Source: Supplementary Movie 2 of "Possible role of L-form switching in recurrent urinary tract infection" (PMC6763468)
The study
The authors collect urine from these patients and ask whether the bacteria in it can live without their cell wall (the "L-form" state), and how patient E. coli isolates respond to antibiotics that target the cell wall.

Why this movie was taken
It is one of a pair testing the same isolate on media with and without osmoprotection; this is the one without. The cells are E. coli ST782, isolated from patient UTI343, which have a cell wall at the start. They are on non-osmoprotective nutrient medium solidified with agar or agarose, containing 0.4 mg/ml phosphomycin, an antibiotic that blocks synthesis of cell-wall precursors. The paired medium contains sucrose and magnesium sulphate. Single transmitted-light view, apparently phase contrast; no fluorescent marker. Time-lapse slides were kept at 30 °C. The frame interval, total duration and scale are not stated for this file, and no clock or scale bar is visible in the first and last frames.

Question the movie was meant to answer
What happens to the shape, growth, division and integrity of these bacteria over time with phosphomycin when the medium gives no osmotic protection?

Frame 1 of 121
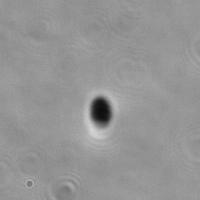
A single E. coli cell of the patient isolate sits on the medium with its envelope apparently intact: it is a short, plump oval, about one and a half times as long as wide, and evenly phase-dark, as expected of a cell holding dense cytoplasm behind a sealed membrane. One pole is blurred, probably because the cell tilts out of focus, so its true length may be greater.

In E. coli generally, dissolved solutes draw water in, and the resulting turgor presses the inner membrane against a thin peptidoglycan mesh, with the outer membrane sharing the load. To elongate and divide, the cell must cut this mesh and insert new material. Phosphomycin is known to enter through sugar-phosphate transporters and inactivate MurA, the enzyme for the first committed step in making peptidoglycan precursors. Existing wall survives at first, but continued cutting without replacement should weaken it as the cell grows.

Without sucrose to balance turgor, a breach should leave the membrane bulging and prone to burst, whereas osmoprotection could let a wall-deficient cell survive. The movie tests whether this cell grows, divides, loses its shape or lyses. Here there is no bulge, constriction or loss of contents, so drug damage is not yet evident.

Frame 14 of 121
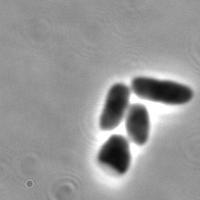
The cell has grown and divided twice, giving four descendants, so phosphomycin has not yet stopped growth or septation. It elongates, constricts at midcell and yields two rods; both then divide at nearly the same time, and the four daughters keep enlarging. Because E. coli septa need new peptidoglycan, precursor synthesis has probably continued at least partly, through slow drug entry or incomplete MurA inhibition; the stored precursor pool is normally small.

Shape control is now slipping, unevenly among sisters. The lower rod was already broader at its outer end before its division, and the daughter that inherited that end is now a swollen, angular cell. Its sister is a tapered oval, while the other two remain rod-like but somewhat wider. Turgor is probably stretching a wall that is being cut faster than it is rebuilt, although the swollen cell's blurred outer edge suggests tilt, which may exaggerate its outline. All four stay phase-dark, with no visible lysis.

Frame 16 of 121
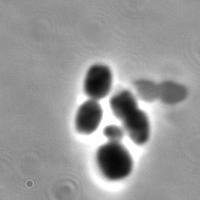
The first cell has now lysed, and it did so while dividing. The rod at the edge of the group cinched at midcell while still phase-dark, then within one frame interval became a pale ghost, so its membrane barrier failed and dense cytoplasm escaped. Both halves emptied together, so they probably still shared cytoplasm; the breach may lie at the septum, where E. coli must cut and build wall at once, but its site is not visible. The ghost keeps its two-lobed outline and looks shorter, consistent with a residual wall or envelope relaxing as turgor is lost.

The other three lineages stay dark and keep growing. One rod has nearly or fully split into two plump ovals, and the tapered oval has elongated and begun constricting. The swollen cell has rounded further and pushed out a small lobe at its inner end, now joined by a narrow neck: either a bulge through weakened wall or a misplaced, minicell-like division. Septation thus continues as shape control worsens.

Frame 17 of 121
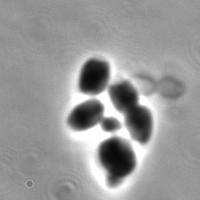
The lysed cell has now lost most of its remaining contents. The grey fill still visible in its two lobes has faded, leaving two thin outlines joined at the waist. Release therefore had a fast first stage and a slower remainder, and the outline is probably outer membrane with residual peptidoglycan, since a bare membrane would be unlikely to hold this shape.

The swollen cell has largely or fully pinched off its inner lobe: the neck is gone and the lobe remains dark, so it sealed without obvious leakage. This favours a misplaced, minicell-like division, although a bulge that pinched off remains possible. A new small lobe now protrudes from the same cell's opposite, outer end, which was smoothly rounded one frame earlier. Such speed suggests membrane pushing through locally weakened wall, but another polar constriction could look similar.

Elsewhere, the two plump ovals have separated and swung apart, and the tapered lineage has widened and deepened its constriction. Growth and division continue despite failing shape control.

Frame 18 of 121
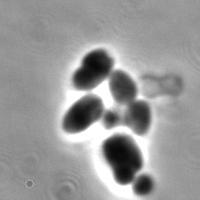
A second cell has now begun to lyse, again while dividing: the tapered lineage, dark and deeply constricted one frame ago, has paled in both halves to a similar grey, and its lower half has shortened. The matched loss suggests the halves still shared cytoplasm. Diffuse grey material beside the lower half, near the constriction and the minicell-like body, is probably escaping cytoplasm or a ruptured bulge. This strengthens the idea that the division site is a weak point, although the breach itself is not resolved.

The swollen cell's outer lobe has enlarged, and a dark, round body now lies beside it. It was probably shed from this cell as membrane-bound cytoplasm that sealed without leaking, by either blebbing or misplaced division.

The uppermost oval now constricts into unequal lobes, while its sister has elongated without a clear waist. The older ghost's waist has loosened, as expected if its residual envelope is relaxing.

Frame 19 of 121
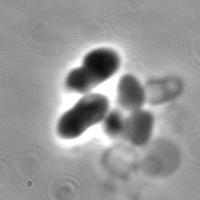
The swollen cell, the most misshapen of the group, has now burst. Dark and bearing an outer lobe one frame ago, it is reduced to a faint, broken outline with debris nearby, so its envelope failed more completely than in the first lysis. Its wall was probably too stretched to hold turgor. The dark body beside it is no longer in place, and a much larger, pale sphere now lies nearby: probably membrane from the burst cell resealed around diluted cytoplasm, or the small body itself swollen with water.

The tapered lineage pales further but keeps much of its grey content, so its leak is slower than the first cell's. The minicell-like body beside it has not paled with it; it looks darker and larger than before, as expected of a separate, sealed compartment that still takes up water or grows.

The two surviving sisters still grow: the uppermost has deepened its unequal constriction, and the other has lengthened and begun to narrow. Each now has a pale patch along one flank, possibly an outer-membrane bulge or widened periplasm, hinting at envelope damage before lysis.

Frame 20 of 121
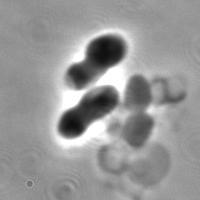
The minicell-like body has now lysed too: dark and sealed one frame ago, it is a small, pale remnant. It paled after its neighbour began leaking, consistent with a separate compartment, and it failed with no visible constriction, so active division is not required for rupture. Pinching off probably left it with a poorly built wall.

The tapered lineage keeps draining, both halves losing about the same share of their remaining grey. The loss is far slower than its first drop, perhaps because turgor has fallen and the breach is small or partly resealed. The pale sphere has faded slightly and now abuts the burst cell's remnant, and the oldest ghost's outline has opened on one side as its residual envelope breaks down.

The two dark sisters still grow and constrict. The lower one's flank patch persists, and the upper one has a new patch at its smaller lobe's outer pole, with a paler waist. Dense cytoplasm is probably separating from the outer envelope there, through widened periplasm or outer-membrane bulging, though neither cell has lost its bulk contents.

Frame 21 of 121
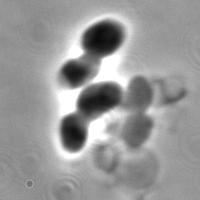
The two surviving sisters have pushed on through division without lysing, so septation still works here despite the damaged envelope. The lower one has narrowed sharply at its waist into two dark, plump halves that have swung out of line, so they are nearly or fully separated.

In the upper one, the large lobe has moved away from the small one, and only a pale, narrower bridge joins them. The dense cytoplasm has probably already been partitioned, leaving the bridge as periplasm wrapped in outer membrane that has not finished constricting; a thin cytoplasmic neck would look similar. The small lobe's dark core is now flanked by pale zones at both ends, which supports widened periplasm there.

The lower sister's flank patch has darkened and shrunk, so such patches can be reversible and need not signal imminent lysis. Among the dead, the tapered lineage still drains, but more slowly than in the previous interval, in step in both halves. The pale sphere hardly changes, as expected of a resealed membrane vesicle, while the oldest ghost fades further.

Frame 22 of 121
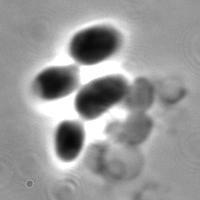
Both surviving sisters have finished dividing, giving four separate, phase-dark cells, so septation can still end in sealed daughters despite the drug. In the upper pair the pale bridge has parted and neither daughter has lost contents. That favours outer membrane and periplasm finally severing after the cytoplasm was already partitioned. The smaller daughter keeps a pale, pointed corner facing its sister, probably leftover bridge envelope. Its dark core has expanded into much of the former pale zone, so cytoplasm is probably growing back against the outer envelope; this is more evidence that such gaps are reversible.

The longer of the lower daughters has elongated further, so growth continues after division.

Among the dead, the tapered lineage's halves have paled again, so its leak had slowed rather than stopped. The pale sphere now overlaps the burst cell's remnant, and a small ring lies within its outline: probably a membrane vesicle inside it, or one lying above or below.

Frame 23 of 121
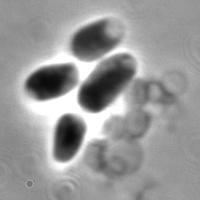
The envelope is now failing at cell poles in two more of the four survivors, each time at the pole opposite the latest division site, where the smaller upper daughter already had a gap. The uppermost cell, evenly dark one frame ago, has a large, rounded pale compartment there, bounded by a thin outer envelope, and its dense cytoplasm curves inward around it. This is probably periplasm ballooning as the inner membrane retreats, although an internal vacuole-like space would look similar. The remaining cytoplasm has also paled somewhat, so it may be diluting or starting to leak, but most of it is retained. The longer lower daughter has elongated further while gaining pale pockets at its far pole and along one flank, so growth can continue alongside this damage.

The other two survivors also lengthen and stay dark. The smaller upper daughter's cytoplasm now fills more of its outer pole, again showing that gaps can shrink.

The dead tapered lineage fades again, and the oldest ghost has collapsed into loops of probable envelope, with a thin, pale, closed-looking ring at its end.

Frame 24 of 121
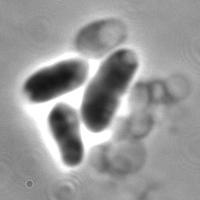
The uppermost cell has now lysed. It was mostly dark one frame ago and is now grey throughout, so its inner membrane probably failed and released much of the dense cytoplasm. It shows no constriction, so division was not the trigger here; this time a large polar compartment came first. That compartment has widened and still stands out against the residual cytoplasm, so a membrane or gel-like boundary probably persists between them. The smooth oval outline suggests that enough envelope remains to hold shape, unlike the swollen cell's collapse.

The three survivors have all lengthened strongly. The longest has a shallow waist, probably starting another division; its flank patch has darkened while its polar pocket remains. The lowest has narrowed, with a slight waist and a new pale patch along its upper flank. The third has become a longer rod. Small gaps thus remain compatible with growth, whereas the large compartment immediately preceded lysis.

The tapered lineage's remains continue to fade.

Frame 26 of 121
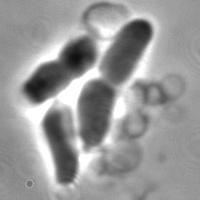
The longest survivor has completed or nearly completed another division, but its inner membrane has probably now failed. Pale gaps first appeared beside the new division site while the upper daughter's polar pocket persisted. Then, within one interval, the dark cores of both halves paled by the same amount just as the pale pockets filled with grey, and the pair enlarged by about a quarter. That pattern suggests cytoplasm spreading through a broken inner membrane into the periplasm while water enters, still held by the outer envelope; an intact inner membrane re-expanding around diluted cytoplasm is less likely, because the cores lost density as the gaps gained it. Their matched greyness also suggests that the halves still share contents. The lower daughter's outer end has narrowed to a small, irregular tip, perhaps an early weak spot.

The third rod has lengthened and constricted into two dark lobes, the inner one plumper. The lowest cell has elongated too, but its flank patch has grown into a long pale strip, with the cytoplasm pressed to the opposite side.

The uppermost lysed cell quickly emptied to a thin envelope, probably pushed outward by its growing neighbours.

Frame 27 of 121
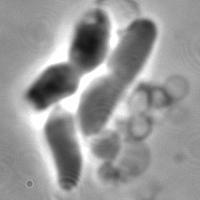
The longest lineage has now breached at its lower daughter's irregular outer tip. That tip is gone, the lower daughter has shortened, and two grey bodies lie just beyond its end, probably extruded cytoplasm, at least partly enclosed by membrane. Both daughters have paled again to nearly the same grey and the boundary between them has faded, so they probably still share contents across an unfinished division, although overlap could also hide a boundary. The sequence fits inner-membrane failure first, with cytoplasm filling the periplasm, and rupture of the outer envelope afterwards.

The lowest cell now follows the same sequence: its flank strip has filled and its contents are greyer, while a polar gap remains, so it may be close to leaking.

The third lineage stays dark and still divides. Its lobes have hinged apart across a paler bridge, and the inner lobe has lengthened despite a new pale pocket at its far pole.

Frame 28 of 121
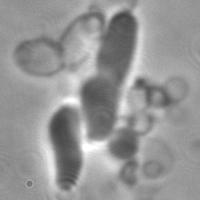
The third lineage, the darkest and seemingly healthiest, has now lysed in mid-division. Both lobes went from dense to nearly empty within one interval, without the gradual paling seen in its neighbour, so sudden rupture needs no visible dilution first. Emptying together suggests that the pale bridge still connected their cytoplasm, although two near-simultaneous breaches are possible. The angular outer lobe has relaxed into an oval ghost, while the inner ghost keeps a rounded outline at the pole where the pale pocket lay.

The longest lineage shifts toward the vacated space and loses almost no further grey, so its breach has probably resealed or slowed for now. Its lower daughter again shows a rounded inner end, so overlap can hide part of the boundary, yet the two halves keep matching grey, which still favours shared contents. One extruded body has rounded and darkened, as expected of sealed cytoplasm, while the other has paled to a ring.

The lowest cell has not leaked as I expected: its polar gap has closed, leaving a paler upper flank.

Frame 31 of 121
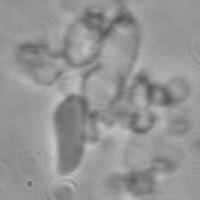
The last two lineages have now failed, and no cell in view keeps its original dense cytoplasm. The longest lineage's breach, which had seemed to reseal or slow, let its contents drain over three successive frames in steps of broadly similar size, leaving a thin ghost whose lower end has broken open. Both halves paled in step throughout, with no visible partition between their ghosts, so shared cytoplasm again looks likelier than complete division. The dark extruded body lost its contents at the first of these steps, and a very thin outline of about its own width stands in its place, then begins to spread; sealing gave it only a brief reprieve without osmotic support.

The lowest cell stayed dark at first, then paled to an even grey and shortened slightly as its flank gap filled. Its inner membrane has probably failed, letting cytoplasm spread and leak while the outer envelope still holds a rod-like outline. Membranous loops beside its flank may mark its breach, or may come from the neighbour's broken end.

The third lineage's outer ghost has crumpled as its residual envelope weakens.

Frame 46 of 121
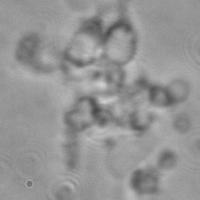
The population's last cell has now lysed, leaving only envelope remains being dismantled. The lowest cell lost most of its remaining grey cytoplasm in two quick early steps, then kept a rod-like ghost that slowly narrowed at its outer end. Only late in the interval did this shell buckle into a crumpled ring with a thin, faint tail. Membrane failure and envelope collapse are therefore separate: residual peptidoglycan and outer membrane probably held the shape until hydrolases or loss of support weakened them.

The longest lineage's ghost shows membrane behaving more fluidly. Its open lower half broke into small loops, while its upper half lost a clear edge and then rounded into a smaller, closed-looking oval. Lipid membrane probably resealed there after the wall gave way, but the interior stays pale, so this is not recovery. The third lineage's outer ghost has also folded into a compact clump.

The small pale ring at the end of the oldest ghost's remains barely changes, so some membrane vesicles last. The larger sphere left near the burst swollen cell is no longer distinct. Nothing in view grows or divides.

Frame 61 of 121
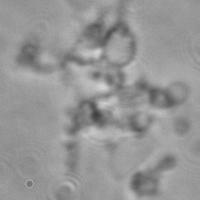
No cell regrows or divides: the dead envelopes keep losing their shape. Of two neighbouring oval ghosts in the upper cluster, one flattens early, its rounded profile sinking to a thin lower arc beneath a dark fold, then changes little. The other stays open and smoothly oval throughout. Since neither has dense cytoplasm, the difference probably lies in how much wall or sealed membrane remains to hold the shape, not in viability.

The crumpled ring left by the lowest cell folds inward more gradually, darkening on one side where membrane probably stacks up, and its faint tail becomes more clearly separated. In the two-part remnant lying apart from the cluster, the rounded piece is drawn out into a club joined to its partner. A separate grey, rounded vesicle near the older remains shrinks by roughly a fifth. Residual hydrolases may be cutting the remaining peptidoglycan, although passive buckling would look similar.

The small pale ring by the oldest ghost persists, so a closed vesicle can outlast walled ghosts. Such persistence without growth gives no sign of a propagating L-form in this medium.

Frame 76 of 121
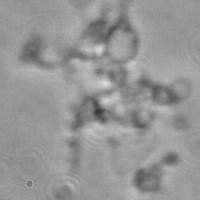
Two envelope remnants are still remodelling, but no cell regrows or divides. In the two-part remnant lying apart from the main cluster, the club-shaped piece first keeps its length, then around the middle of the interval shortens by about a fifth and widens slightly, becoming a compact, dark, rounder body with a clearer gap from its partner. Residual peptidoglycan probably had been holding the elongated form, and once it was cut or buckled, membrane tension could draw the fragment into a rounder shape. A fragment tipping end-on would look similar. Its darkness probably comes from compacted envelope rather than new cytoplasm, because its area does not increase. The partner piece keeps its small pale hollow.

The separate grey vesicle by the older remains continues to shrink and flatten slowly. The large oval ghost, the crumpled ring with the dark fold and the small pale ring barely change, so most remains have reached a slow, nearly stable state. Rounding without enlargement still gives no sign of an L-form growing in this medium.

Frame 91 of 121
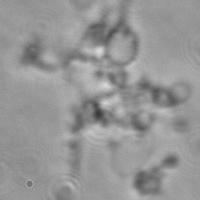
The dead envelopes have nearly reached a standstill: no ghost refills with dense cytoplasm, enlarges or divides, and the whole group only shifts slightly together, which is stage or medium drift. The large oval ghost, the crumpled ring with its dark fold and the small pale ring all keep their form, and the compact body that rounded up earlier shows no further shrinkage. Whatever was reshaping these envelopes, residual hydrolases or passive buckling, has therefore probably largely run down. The grey vesicle by the older remains still flattens very slightly, so slow passive collapse may not be over.

The small pale ring's steady size is also informative. A growing L-form would be expected to enlarge, bleb or darken with new cytoplasm, so this is more likely an inert vesicle. Stillness in one small field cannot prove that every cell elsewhere on the medium is dead, but this lineage shows no recovery without osmotic support.

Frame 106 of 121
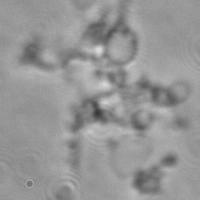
The dead envelopes stay close to standstill: no ghost regains dense cytoplasm, swells, buds or divides, and the whole group shifts only slightly together. The large oval ghost, the folded ring, the compact dark body and the small pale ring all keep their size and outline, so the faster reshaping has not restarted. That supports residual hydrolysis or buckling having largely run its course, with the remaining wall fragments and membrane now held without turgor or metabolism.

Slow, passive change continues in two thin remnants. The grey vesicle by the older remains flattens a little more. A very faint, wide outline between the main cluster and the two-part remnant, probably emptied membrane, becomes slightly rounder on one side without widening, as slack membrane might when it relaxes; a small focus change could look similar. Neither gains contents or buds, which argues against a growing L-form. Two successive intervals without growth strengthen the case that this lineage is dead, though a dormant survivor elsewhere on the medium cannot be excluded.

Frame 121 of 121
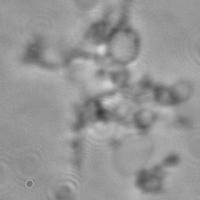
The dead envelopes hardly change over this last interval: no ghost refills, enlarges, buds or divides, and the large oval ghost, the folded ring, the compact dark body, the small pale ring and the wide faint outline keep their form while the group only jitters together. Only the grey vesicle by the older remains flattens slightly further. With turgor and metabolism gone, little force or enzyme activity probably remains to reshape them.

The lineage's fate is therefore settled within this view. Phosphomycin did not stop growth or septation at first; the cells divided while losing shape control, then every one lysed, often but not always during constriction. That fits wall being cut faster than precursors could replace it, until turgor broke the membrane. Some membrane resealed into vesicles, but none grew, so no propagating L-form arose here. Whether sucrose and magnesium would have rescued these breached cells is a question for the paired movie.

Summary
These E. coli depend on continual peptidoglycan synthesis to contain turgor, and phosphomycin is known to block precursor supply. The frame interval is unknown, so times are frame numbers. The starting cell (frame 1) grew and divided twice by frame 14, as sisters began to widen unequally. The first lysis came at frame 16 in a constricting cell, a second began at frame 18 and drained gradually to frame 23, and the most swollen cell burst at frame 19. Surviving sisters kept growing and dividing through frame 22 despite pale gaps between cytoplasm and envelope. Further lysis followed at frame 24 and frames 27–31, and the last cell had lost nearly all its grey contents by frame 33. Ghosts then folded or rounded until about frame 76; afterwards only slight flattening and rounding of thin remnants continued to frame 121.

Three pale bodies should be kept apart. The large sphere of frame 19 fades by about frame 33. The small pale ring that persists to the end appears at the oldest ghost's remains by frame 23. The very faint, wide outline seen late probably spread from the extruded body that emptied at frame 29, though merging with the large sphere is possible. None grew into an L-form.

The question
The movie answers clearly for this one lineage. Without osmotic protection, growth and division continue at first (frames 1–14), shape control fails unevenly (frames 14–19), and every descendant in view loses its contents (frames 16–33). Frames 19 and 24 show dividing or elongating cells beside ghosts; frames 46 and 121 show only remains, with no L-form growth. The movie's own description speaks of a switch from rod to L-form; here swelling, lobes and extruded bodies may be the start of that switch, but none survives.

The paired movie gives the contrast. With osmoprotection and the same drug, the same isolate also reaches about four cells and loses its shape, but then becomes irregular, phase-dark bodies that enlarge and multiply, with large dark bodies still present in its last frame. This fits osmotic support deciding survival after wall failure.

The answer is only partial in general: one founder was followed in each, lysis rate cannot be given in minutes, and survivors elsewhere cannot be excluded. With no untreated cells here, phosphomycin as the cause is inferred from its known action.

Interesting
First, several cells lysed while constricting, both halves paling together (frames 16, 18, 28). The septum may be a weak point when precursors run short. In the authors' movie of another isolate without osmoprotection, one constricted rod also balloons between its two arms before emptying. But at least three bodies here failed without visible constriction (frames 20, 24, 30–33). Moderately sure. Test: block FtsZ or PBP3 before adding drug, and image membrane and septal markers to locate breaches.

Second, some pale polar or flank gaps shrank while cells stayed dark (frames 20–23), yet a large one preceded lysis (frames 23–24). At frame 26 the gaps filled as both cores paled equally, which looks like cytoplasm spreading through a broken inner membrane rather than recovery. The gaps are clear; their identity as periplasm is uncertain. Test: label periplasm, inner membrane and cytoplasm separately.

Third, closely related cells lysed at very different times, some within one frame (frames 16, 28) and others through a stepwise grey stage (frames 18–23 and 26–31). This could reflect inherited wall damage, precursor supply or drug uptake, or resealing of breaches. The difference is clear, its cause speculative. Test: track many lineages with a wall-synthesis probe and a membrane-permeability dye.

